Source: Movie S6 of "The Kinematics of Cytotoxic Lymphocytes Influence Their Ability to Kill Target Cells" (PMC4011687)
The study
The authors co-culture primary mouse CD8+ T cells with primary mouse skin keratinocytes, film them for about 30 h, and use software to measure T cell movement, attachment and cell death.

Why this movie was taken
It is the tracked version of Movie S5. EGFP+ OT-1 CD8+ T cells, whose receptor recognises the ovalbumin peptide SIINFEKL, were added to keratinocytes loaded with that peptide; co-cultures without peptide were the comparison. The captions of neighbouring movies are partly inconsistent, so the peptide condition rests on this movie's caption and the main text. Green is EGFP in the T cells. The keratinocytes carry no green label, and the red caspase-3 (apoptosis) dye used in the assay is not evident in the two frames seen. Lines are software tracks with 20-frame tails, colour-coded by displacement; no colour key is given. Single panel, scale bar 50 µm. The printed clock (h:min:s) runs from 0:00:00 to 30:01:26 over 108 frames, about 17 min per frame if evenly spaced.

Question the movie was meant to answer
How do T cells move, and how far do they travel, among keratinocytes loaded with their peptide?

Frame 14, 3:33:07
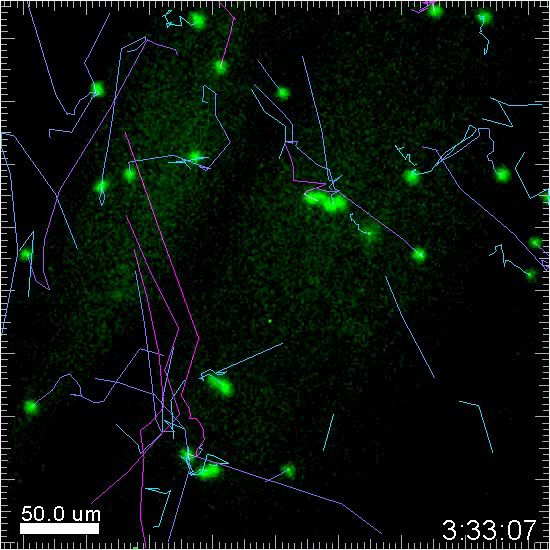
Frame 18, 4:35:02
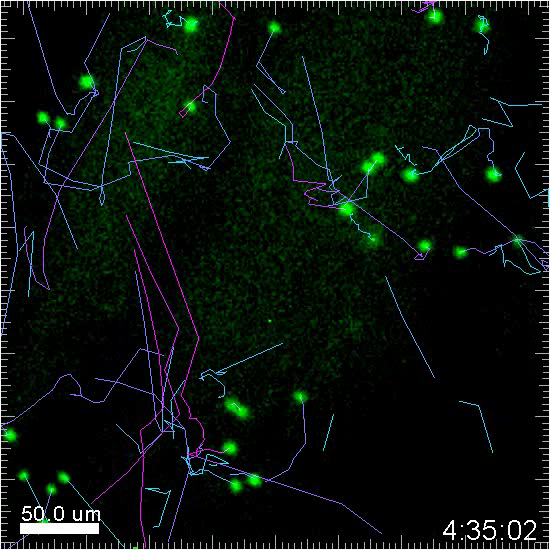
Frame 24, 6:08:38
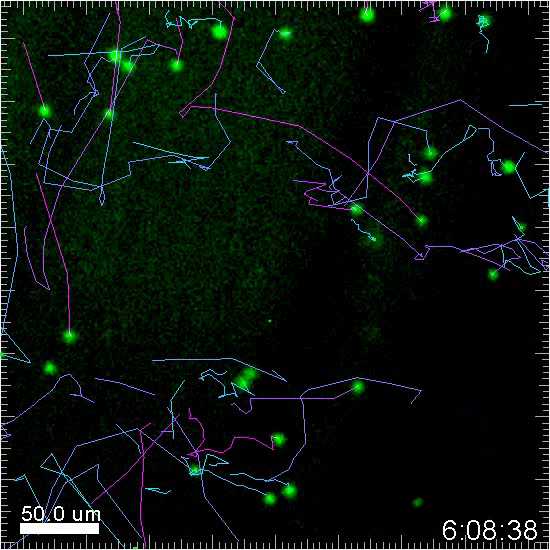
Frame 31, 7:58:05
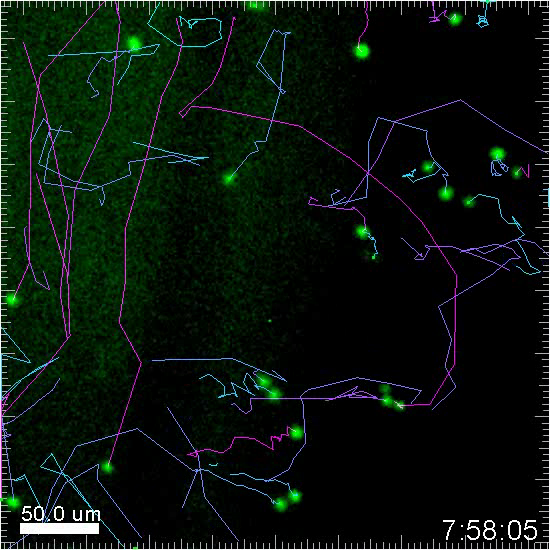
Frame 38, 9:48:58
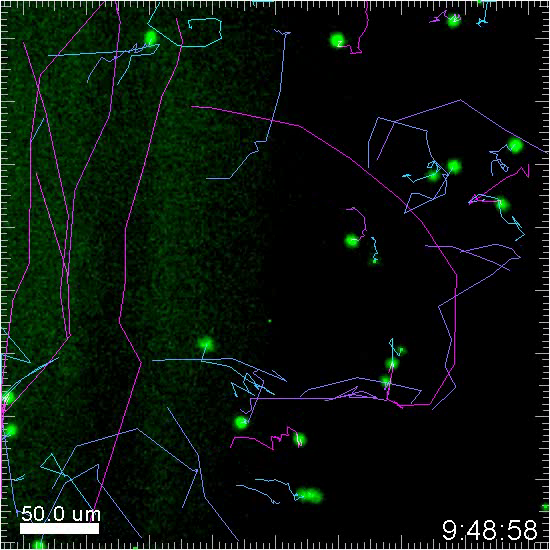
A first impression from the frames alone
One T cell appears to hold a single site for about 21 h, longer than the hold the notes call longest. The sampled panels show a T cell at nearly the same place from about 2:33 to about 24:13. It wanders within roughly 25 µm while others run past, and its 20-frame tail is repeatedly a small knot. The notes name the lower pair (at least ten hours) as the longest hold and do not list this cell. Its move outward starts around 23:21-24:13, as a large newcomer stops within about 20 µm, and the newcomer then keeps that ground. A near-permanent resident among fast transients suggests a distinct state: a stable synapse that does not kill, tissue-resident-like adhesion, or a resistant target. A trapped or unhealthy cell is also possible. Identity between sampled panels is inferred from position.

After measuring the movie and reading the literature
One T cell stays by one spot 21 hours
One killer T cell of those tracked stayed within about 16 micrometres for about 21 hours, the last 16 of them beside one mound that is probably a skin cell, but the source paper already reports attachments about this long as the norm.

What cannot be tested comes first. There is no clear OT-1 no-peptide movie, the target is unfocused and leaves the field at about 24 h, and nothing marks a synapse or T cell state. The claim covers one cell in one field.

The long stay is real. Frame-by-frame following gives one continuous T cell from frame 7 to 93, with one merged frame and no step above 8.4 µm; before the end no other cell came nearer than 10.5 µm. From frame 10 to 89, 21.1 h, it stayed inside a circle of radius 16 µm. It tops my ranking, but only just: 3 of 96 tracks hold for 10 h or more, and a lower-pair track holds 20.3 h, with possible swapping of its two cells.

It is not one 21 h hold. For the first 6 h or so the cell roamed slowly. From about frame 30 a low mound, probably a keratinocyte, appears at its left in transmitted light and is there in 60 of 60 frames to frame 89, about 16 h. The same offset beside 774 other T cell positions shows a median near zero, though 7.6% are as strong. My first measure of the two moving together looked strong but was weak when repeated with fixed windows, so I rely on constant neighbourhood, not on fine co-movement.

The ending was misread. A larger T cell touches the resident at frames 88-91. The resident then goes out through the field edge, and the mound's relief shifts right at frames 90-91 and disappears by 92-93. The pair probably left together, so there is no evidence that the T cell let go of a living target.

No red death signal appears over the mound by 24 h, while a red ball elsewhere in the field is clearly detected. That is not yet a resistant target. The paper puts most keratinocyte deaths at 21-25 h (Fig. 3A), and shows that some targets survive 30 h (Fig. 4B).

The source paper already carries the main finding. Its abstract gives 21 h of attachment on average before killing, Fig. 2A shows one such attachment, and Fig. 5B plots about 20-27 h with peptide and a few hours without. A later keratinocyte study, PMC5814191, plots attachment durations again and reports that blocking caspase-3 does not change them. A distinct non-killing or resident-like state is not supported. What remains is one example of a reported behaviour, so I score it low.

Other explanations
1. Slow local crawling without a synapse, about 15%. For: early roaming, 12 x 16 µm. Against: a constant neighbour in 60 of 60 later frames.
2. Distinct stable non-killing state or resistant target, about 5%. For: no red seen. Against: one cell, target lost with it at about 24 h inside the reported killing window (peak 21-25 h, Fig. 3A), no synapse or state marker.
3. Trapped, dying or debris, about 4%. Against: stays bright, detected area grows from about 150 to 250-285 px, keeps making small movements.
4. Identity swap, under 2%: frame-by-frame following, one merged frame resolved by size.
5. Drift or hot pixel, under 1%: other cells cross freely; the cell moves.

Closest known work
PMC4011687 (source, opened), nearest: same assay and attachment length; differs in that attachments are described as ending in target and T cell death.
PMC5814191 (opened, passages): same OT-1/keratinocyte assay, attachment durations plotted; killing after 13.3 h (perforin-competent) and 18.4 h (perforin-deficient, E7 targets); caspase inhibition does not change attachment duration, so long holds without apoptosis are on record with an inhibitor.
PMC8410835 (opened, passages): many T cell-tumour contacts non-lethal, mostly short.
PMC5520949 (opened, passages): same group; T cell loss follows prolonged attachment.
PMC7386628 (abstract only): delayed, heterogeneous killing.
Left as new: nothing beyond one example without visible red by 24 h.

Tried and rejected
Withdrawn: strong mound-cell correlation, not reproduced with fixed windows. Withdrawn: the resident moving away from a living target; the mound went with it. Fixed-position red after frame 90 (11-13 against 13-14) cannot give target fate, because the mound had gone. Block phase correlation for drift was unusable. First tracker broke this track. A 30 h hold in S3 was a hot pixel, and S7 counts were rejected as a control. Following the dim smudge near (350,245) failed to start. Tissue-resident-like adhesion cannot be tested.

